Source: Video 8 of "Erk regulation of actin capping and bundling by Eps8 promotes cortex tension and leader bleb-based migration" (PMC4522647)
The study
The authors use human A375 melanoma cells, which carry the B-Raf V600E mutation that activates the Raf/MEK/Erk pathway, to test how Erk and the actin-binding protein Eps8 affect the actin cortex, membrane blebs and migration of non-adherent cells under confinement.

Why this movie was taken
It compares Erk kinase activity in live cells under three conditions, side by side: on fibronectin-coated glass (left, adhesive), on uncoated glass (middle, non-adhesive), and between uncoated glass and an agar pad (right, labelled "Under agarose", non-adhesive and confined). All cells express EKAREV, a FRET biosensor whose YFP/CFP emission ratio rises when Erk phosphorylates it. Colour shows this ratio, not the amount of sensor: red is high, blue is low. Black pixels lie outside a mask made by thresholding the CFP image. Images are spinning-disk confocal sections through the central plane. The printed clock runs from 0 to 300 s over 61 frames, about 5 s apart. Scale bar 5 µm.

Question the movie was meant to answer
Where in the cell is Erk active, does this change over time, and does it differ between the three conditions?

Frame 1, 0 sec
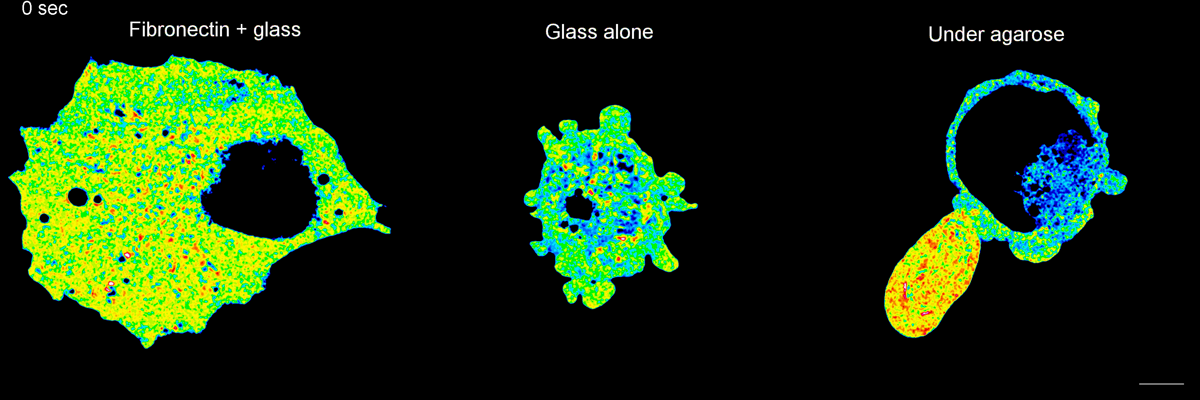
These A375 melanoma cells carry B-Raf V600E, which keeps the Raf/MEK/Erk cascade switched on without growth-factor input. EKAREV reports the balance between Erk and the phosphatases that oppose it, so the movie asks whether active Erk is evenly spread or concentrated where the cortex is being remodelled. Blebs form when myosin-driven cortical tension pushes cytoplasm out where the membrane detaches from the cortex or the cortex breaks; actin then normally reassembles beneath the membrane and retracts the bleb.

On fibronectin, the cell has spread into a broad, thin shape with pointed edges, presumably held by integrin adhesions, and its FRET ratio is moderately high and fairly even across the cytoplasm. The large sensor-poor void is probably the nucleus, so nuclear Erk goes unread. On bare glass, the cell stays compact and carries many small blebs around its margin, with a lower ratio that is slightly higher in several blebs than in the centre.

Under agarose, the cell is polarized: one large bleb, joined to the body by a neck, has the highest ratio, while the body and smaller blebs read low. This suggests Erk activity is concentrated in the large bleb, although sparse sensor makes the body's ratio less certain. One frame cannot show whether this difference lasts.

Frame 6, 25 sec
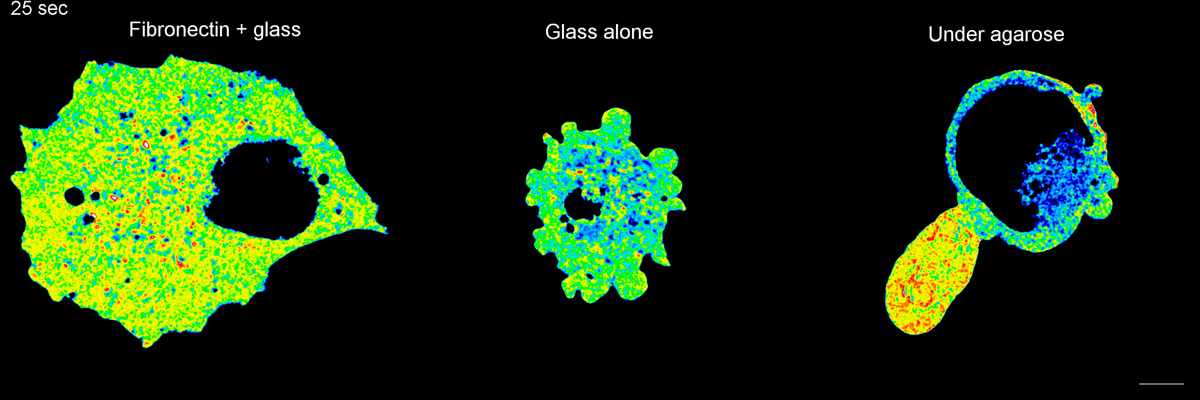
The confined cell keeps its Erk activity polarized: the large bleb holds a high ratio for 25 s while most of the body stays low. Cytosolic sensor should mix within the bleb quickly, so a lasting step at the neck suggests slow exchange through it, or local phosphorylation balanced by phosphatases in the body. In another confined cell from this study, photoconverted mEos2 evens out within a large bleb in about 10 s while the body stays low. The large bleb does not collapse, although its tip draws back about 0.4 µm. That need not mean a slack cortex: in leader blebs, cortical actin flows from tip to neck, where myosin is concentrated (PMC8253594). Two small blebs bud from the opposite side of the body at 10-15 s without matching its ratio. As the first appears, the whole body reads high for one frame, probably because cytoplasm moves between the YFP and CFP exposures.

On bare glass, blebs turn over in seconds. One bulges from the lower margin by 5 s, reading low, and is round and ordinary by 10 s, as expected for pressure-driven inflation, while a neighbouring finger narrows, presumably as its cortex contracts. The fibronectin cell stays spread, with no clear shift in Erk activity.

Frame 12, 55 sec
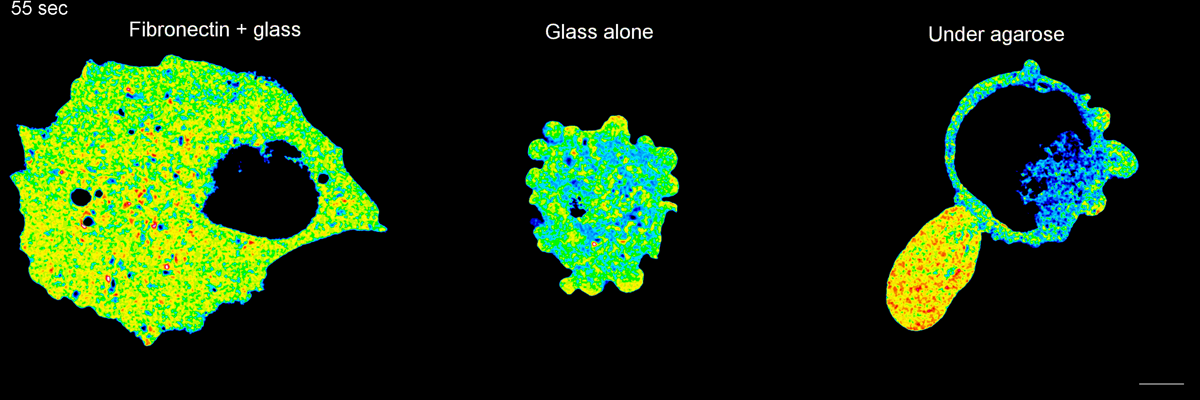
The confined cell sustains its Erk polarity while its body keeps making ordinary blebs. The large bleb stays high as its tip draws in by only about half a micrometre. On the opposite side of the body small blebs open; one bursts out by 50 s and is round by 55 s, its ratio settling close to the body's rather than the large bleb's. A broad bulge of the body near the neck flattens over the same period. Becoming a bleb therefore does not by itself bring high Erk activity. The large bleb's size, persistence or narrow neck probably matters, letting it hold a separate kinase-phosphatase balance. In neurons, MAPK phosphorylation blocks Eps8's capping of actin filaments but leaves its side-binding intact (PMC2696597), so high Erk could favour longer, bundled filaments in this cortex, though neither protein is labelled here.

On bare glass, new blebs inflate at the upper margin by 40 s, read low, and match their neighbours by 45 s, supporting the exposure-motion explanation. Some longer-lived blebs remain modestly above the cell centre, a much weaker gradient. The cell's small sensor-free void is closing, from about 6 µm² at 30 s to under 3 µm² at 45 s, so the section or the organelle is shifting and the centre is not quite the same cytoplasm throughout. The fibronectin cell stays spread with broadly even Erk activity.

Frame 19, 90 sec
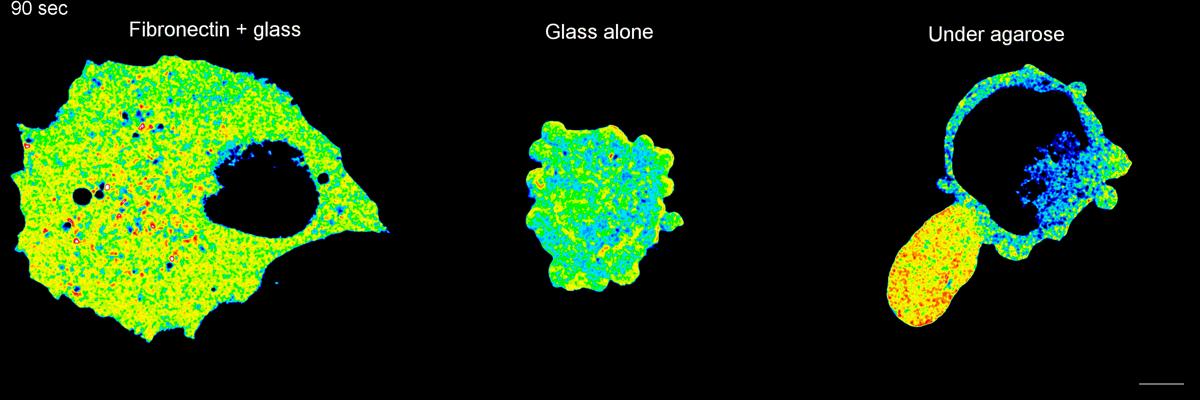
The confined cell's body keeps generating enough pressure to bleb beside the large bleb, yet the Erk boundary at the neck holds. A bleb bursts from the body near the neck at 60 s, is broad and round by 65 s, and is somewhat shallower by 90 s, when another small one appears on the neck's other side. Both keep a body-like ratio, so closeness to the large bleb does not raise Erk activity.

Across the body, the round bleb becomes pointed by 80 s and an upper neighbour flattens, probably as actin and myosin reassemble beneath their membranes and contract. A new round bleb opens beside the pointed one by 80 s. The large bleb behaves differently: its tip has drawn in by about 1.3 µm since the start, but it widens slightly and keeps nearly the same area and the same high ratio. It is rounding rather than emptying, so its cortex may well be under tension, although neither actin nor Eps8 is labelled.

On bare glass, a new bleb is out on the lateral margin by 75 s and persists, without a sustained change in Erk activity. The central void has closed by about 65 s. The fibronectin cell stays spread and its ratio steady, with only small edge adjustments.

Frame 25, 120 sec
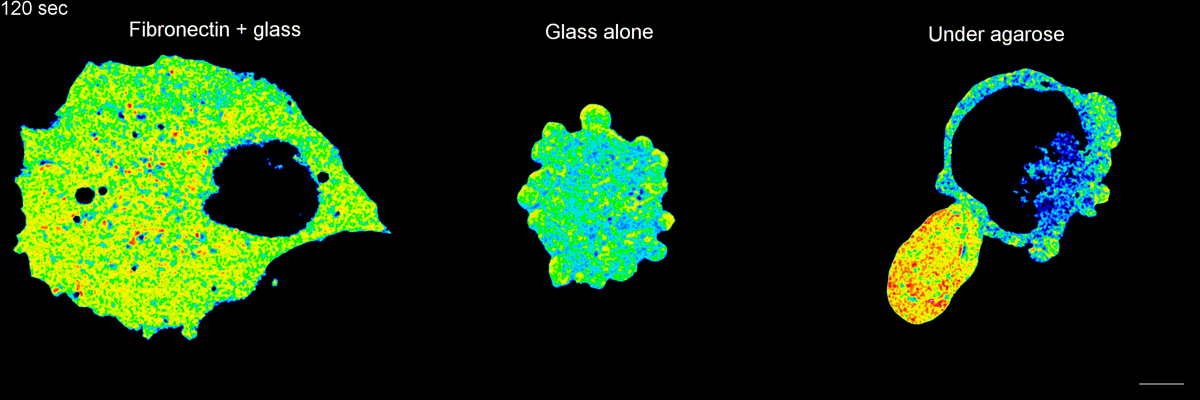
The confined cell's body shifts its blebbing along the margin while Erk stays high only in the large bleb. As the pointed bleb opposite the neck shrinks, a new one bursts out beside it by 100 s and rounds by 105 s. Further bulging from 110 s joins it into a broad shelf by 120 s. Probably the membrane peels progressively from the cortex, and contraction of the older bleb may push cytoplasm into the newer ones. Even this wider protrusion keeps a near-body ratio, so modest broadening is not enough to raise Erk activity. Near the neck, the shallow bleb flattens by 115 s, and another opens nearby by 120 s.

Retracting edges briefly read high, just as expanding ones read low. That opposite pairing fits the exposure-motion explanation better than bursts of Erk activity.

On bare glass, an upper bleb emerges low at 110 s and matches its neighbours by 115 s. The fibronectin cell remains spread, with steady Erk activity.

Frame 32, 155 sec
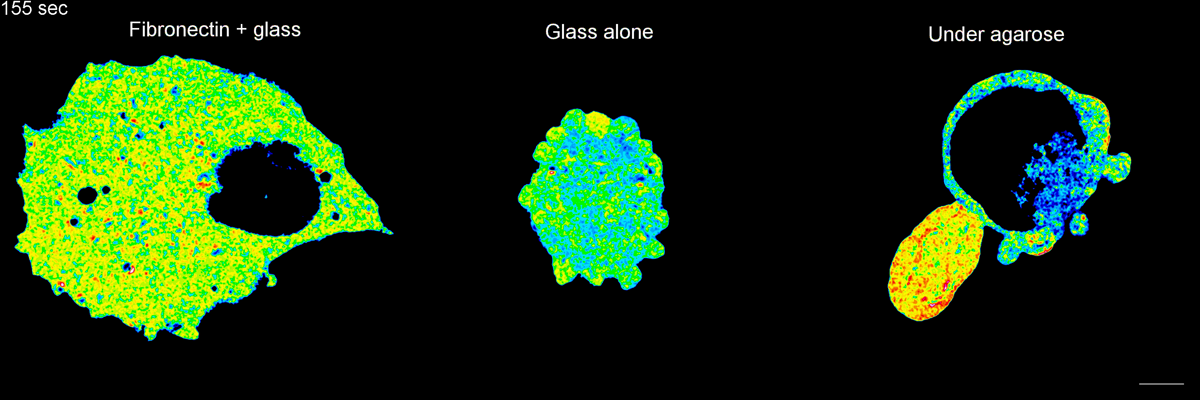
The confined cell relocates its blebbing again while Erk stays high only in the large bleb. A round bleb emerges beside the shelf at 135 s and sits on a narrow stalk by 140 s, when another opens next to the older bleb near the large bleb's neck. The shelf then narrows and the older bleb flattens, as does the small bump on the neck's other side, probably through renewed cortical contraction. By 155 s another bleb appears as an island, presumably joined to the body outside this optical plane.

The stalked bleb reads slightly above the adjacent body but far below the large bleb. A narrow neck is therefore not enough within about 20 s, though sensor phosphorylation may need longer to build up.

On bare glass, the tall upper bleb shortens as neighbours bulge beside it. It reads above the other blebs in most frames from 135 to 155 s, with a brief dip at 150 s. Movement between exposures should give a high edge for one frame, so this longer elevation fits a local difference in Erk activity better, although some stable optical difference could also cause it. The fibronectin cell stays spread, with steady Erk activity.

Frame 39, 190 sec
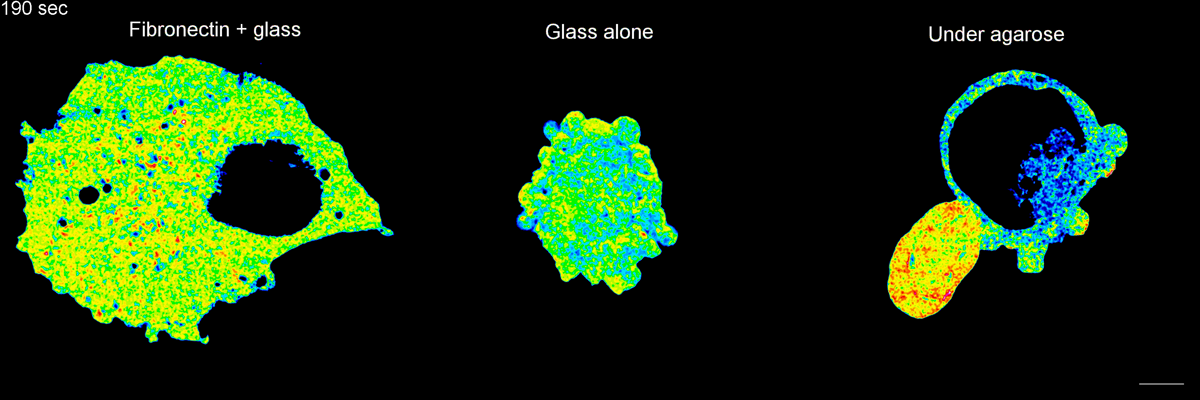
The confined cell's body keeps cycling through blebs, while the large bleb alone keeps its shape and high Erk activity. The island seen at 155 s is joined to the body by 160 s, supporting its reading as a bleb. The stalked bleb lasts to 170 s, then shrinks to a bump by 180 s as a broader bleb stands beside it. Near the large bleb's neck, the older bleb shortens and another appears as an island at 180 s, joining the body as a blunt protrusion by 185 s. Probably, recovering cortex contracts at one site and pressure finds weaker attachment next door.

The stalked bleb never approached the large bleb's ratio in about 35 s, which weakens the idea that a narrow neck is sufficient, although sensor kinetics could still matter.

On bare glass, the flattened remains of the tall upper bleb keep a ratio above that of the other blebs through 190 s, as two rounder neighbours stand on either side. Such persistence is hard to explain by movement between exposures; a small zone of higher Erk activity left in the retracted bleb is possible. Several new blebs are out at 190 s, some reading low, while the cell centre reads slightly higher than at 155 s. The fibronectin cell's Erk activity stays broadly even, with small edge adjustments.

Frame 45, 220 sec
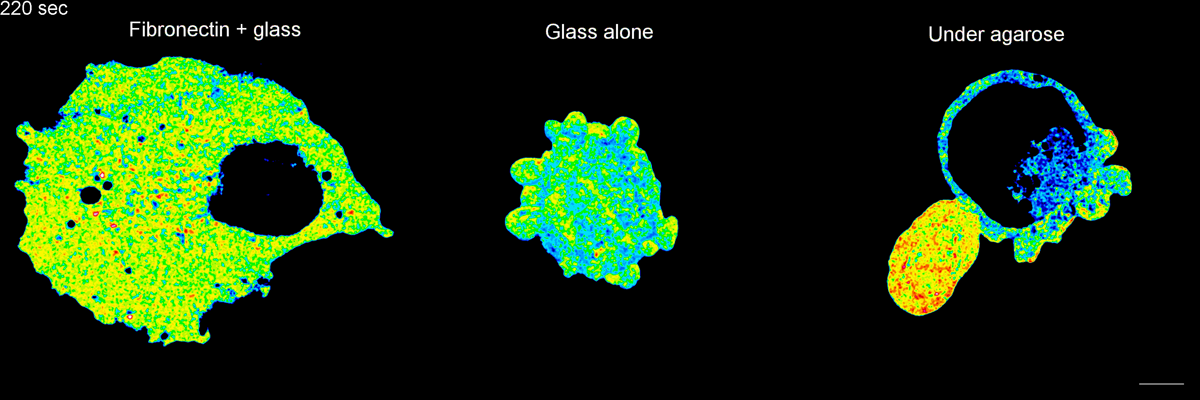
The confined cell's body moves its blebbing along the side opposite the large bleb, whose Erk activity stays high. A new bleb bursts out below the upper one by 195 s, reading low, then rounds and settles near the other blebs' ratio by 205 s. A second, broader bleb fills the gap beneath it by 215 s, and the older bleb there is lost into this bulge and a flattened margin by 220 s. Probably the membrane peels from cortex next to an existing detachment. Both new blebs read above the sensor-poor body centre but far below the large bleb.

At 210 s, very high edges and gaps in the masked cytoplasm appear just before the second bleb, then vanish by 215 s. Fast movement between exposures explains this better than an Erk burst.

On bare glass, two large blebs now project from one side, and most blebs again read modestly above the centre, so that weak gradient fluctuates. The fibronectin cell stays spread, with steady Erk activity.

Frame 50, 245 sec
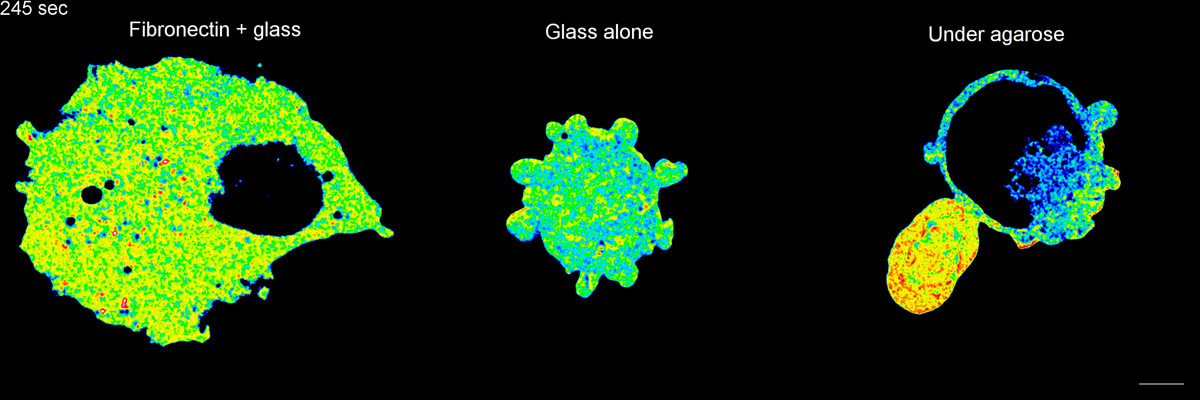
The confined cell's body can bleb even from the thin cytoplasmic rim around the void, well away from the crowded margin, while Erk stays high only in the large bleb. At 230 s, the upper bleb retracts with a very high edge as a low-reading patch appears just above it. By 235 s that patch is a round bleb with an ordinary ratio, and its older neighbour has flattened. High retracting and low expanding edges in one frame strongly support the exposure-motion explanation. Lower blebs also flatten by 245 s, probably through cortical contraction.

A small bud emerges from the opposite rim at 240 s and is round by 245 s, so the rim probably still transmits pressure and has weak cortical attachment. Its ratio is also near the body's.

On bare glass, new blebs start low on the upper side at 230 s and the bottom at 235 s, then lengthen without sustained Erk elevation. The high-ratio zone left by the old tall upper bleb shrinks and fades toward the other blebs' level by 245 s, so such a local rise can last for a minute or more and still dissipate. The fibronectin cell stays spread, with steady Erk activity.

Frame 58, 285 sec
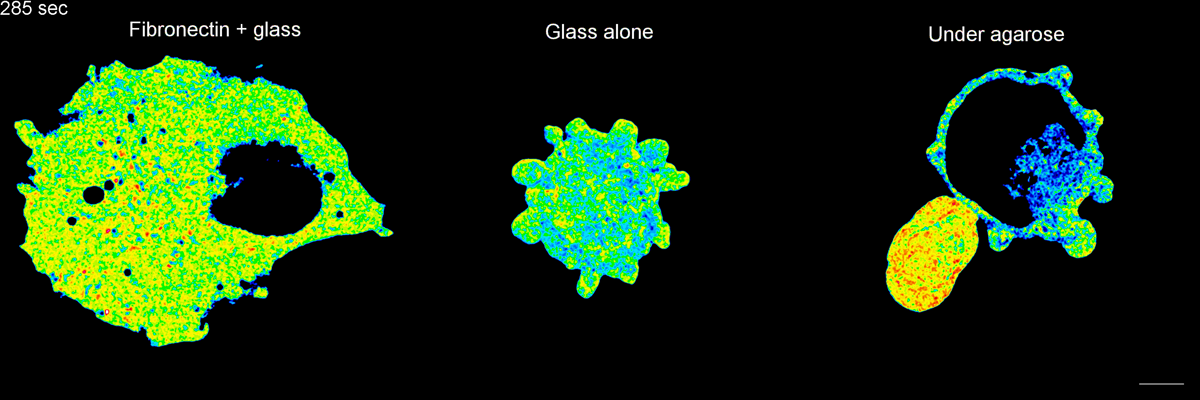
The confined cell's thin rim completes the bleb cycle while the large bleb alone stays high in Erk activity and does not retract. The rim blebs that opened at 230-245 s stay round to about 265-270 s. By 280 s they are pointed with high-reading edges, and by 285 s they are smaller. Even the thin rim can therefore pull blebs back, probably by rebuilding a contractile actin cortex.

New blebs replace them. One rounds on the margin opposite the large bleb by 265 s, another is out on the upper rim by 270 s, and a large one fills the lower margin by 280 s. Beside the neck, a low-reading patch at 250 s becomes a clear bleb only by 270 s, perhaps after failed starts or growth outside this plane. All remain far below the large bleb's ratio, including the broad lower one.

On bare glass, an upper-side bleb emerges low at 265-270 s and matches its neighbours by 280 s as the adjacent bleb later shortens. The fibronectin cell stays spread, with steady Erk activity.

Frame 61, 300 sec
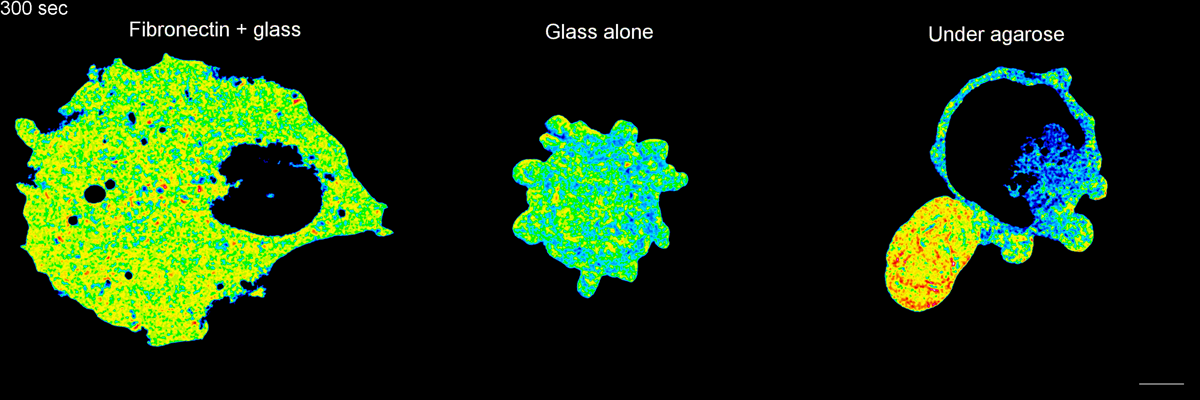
The confined cell's body ends the movie still blebbing, while Erk activity remains concentrated in the large bleb. At 290 s a low-reading protrusion pushes into the gap between the neck and the older bleb, which is shrinking with a high edge. By 295 s the protrusion lies against the large bleb, and by 300 s a round bleb has burst out beside it. Probably, contraction of the older bleb drives cytoplasm through weakly attached membrane next door. The protrusion's ratio recovers only to near the body's. Its membrane and the large bleb's should still separate the two, so contact alone would not be expected to share active Erk. Elsewhere the rim blebs flatten further, nearly completing their retraction.

On bare glass, an upper bleb distorts with very high edges at 295 s and is broad and ordinary by 300 s, again fitting movement between exposures. The fibronectin cell stays spread with a steady ratio, but parts of its margin have drawn back and a small rounded knob now stands out from it.

Over 300 s, Erk activity is fairly even with adhesion, weakly higher in blebs on glass with a difference that shrinks, and stably polarized under confinement, but this is one cell per condition. The movie does not show what maintains the polarity.

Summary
B-Raf V600E supplies Erk signalling in all three cells, while adhesion and confinement accompany different cortical behaviour. On fibronectin, the cell stays spread for 300 s with moderately high, fairly even Erk activity, although parts of its margin draw back. On bare glass, the compact cell renews small blebs within seconds. Its Erk activity is lower, and its blebs read weakly above the centre. One tall upper bleb is an exception: it flattens after about 140 s, yet its site stays above the other blebs until about 235 s.

Under agarose, the cell is polarized from 0 s: Erk activity stays high in one large bleb, above even the fibronectin cell, and low in the body until 300 s. The body continually blebs and retracts. A stalked bleb lasts from about 135 to 170 s, rim blebs open at 230-245 s and have largely flattened by 300 s, and another bleb bursts out beside the large one at 300 s. None approaches the large bleb's ratio. Pressure probably inflates these blebs and rebuilt actomyosin retracts them, but neither was labelled. The large bleb slowly shortens and widens without losing much area.

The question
Erk activity is broadly even in the fibronectin cell, slightly higher in many blebs on bare glass, and strongly concentrated in the large bleb under agarose. The confined pattern persists in all 61 frames. The bare-glass gradient fluctuates and weakens, mainly as the centre's ratio rises; the early closing of a central void makes that centre harder to compare over time. Brief extreme ratios at moving edges, and one-frame rises across the confined body, probably reflect motion between exposures.

The movie answers location and persistence clearly for these cells, but the difference between conditions only partly. It shows one cell per condition, sparse sensor makes the confined body's ratio less certain, and the void, probably the nucleus, is unread. It shows neither how polarity began nor whether Erk causes the bleb's behaviour. In a companion movie, a large bleb is lost within about 10 min of MEK inhibition and the cell edge becomes spiky, which supports a requirement for Erk signalling.

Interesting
1. The large bleb's tip draws in by about 2.7 µm, mostly before 200 s, while its width grows by about 0.6 µm and its area falls only from about 95 to 92 µm². Erk stays high throughout. It is rounding rather than draining into the body, perhaps through cortical tension; leader blebs are known to carry actin flow toward a myosin-rich neck (PMC8253594). I am confident of the shape change, not its cause. Volumetric imaging with actin and myosin markers would test this.

2. A stalk (135-170 s) does not give a small bleb high Erk activity, yet on glass one flattened bleb site stays high for over a minute. Polarity may require size, age or a distinct cortex. In another confined cell of this study, photoconverted mEos2 evens out within a large bleb in about 10 s while the body stays low, so a neck can slow mixing. Sensor kinetics could hide fast changes, and a stable optical difference could mimic the glass zone. A phosphorylation-dead sensor and tracking large blebs from birth would help.

3. New blebs often open beside shrinking ones (180, 215, 235 and 300 s). Retraction may push cytoplasm through neighbouring weak cortex, or the membrane may peel sideways. I am moderately confident of the pattern, but crowding could produce it by chance. Compare bleb positions with randomized sites, then locally ablate or contract the cortex.

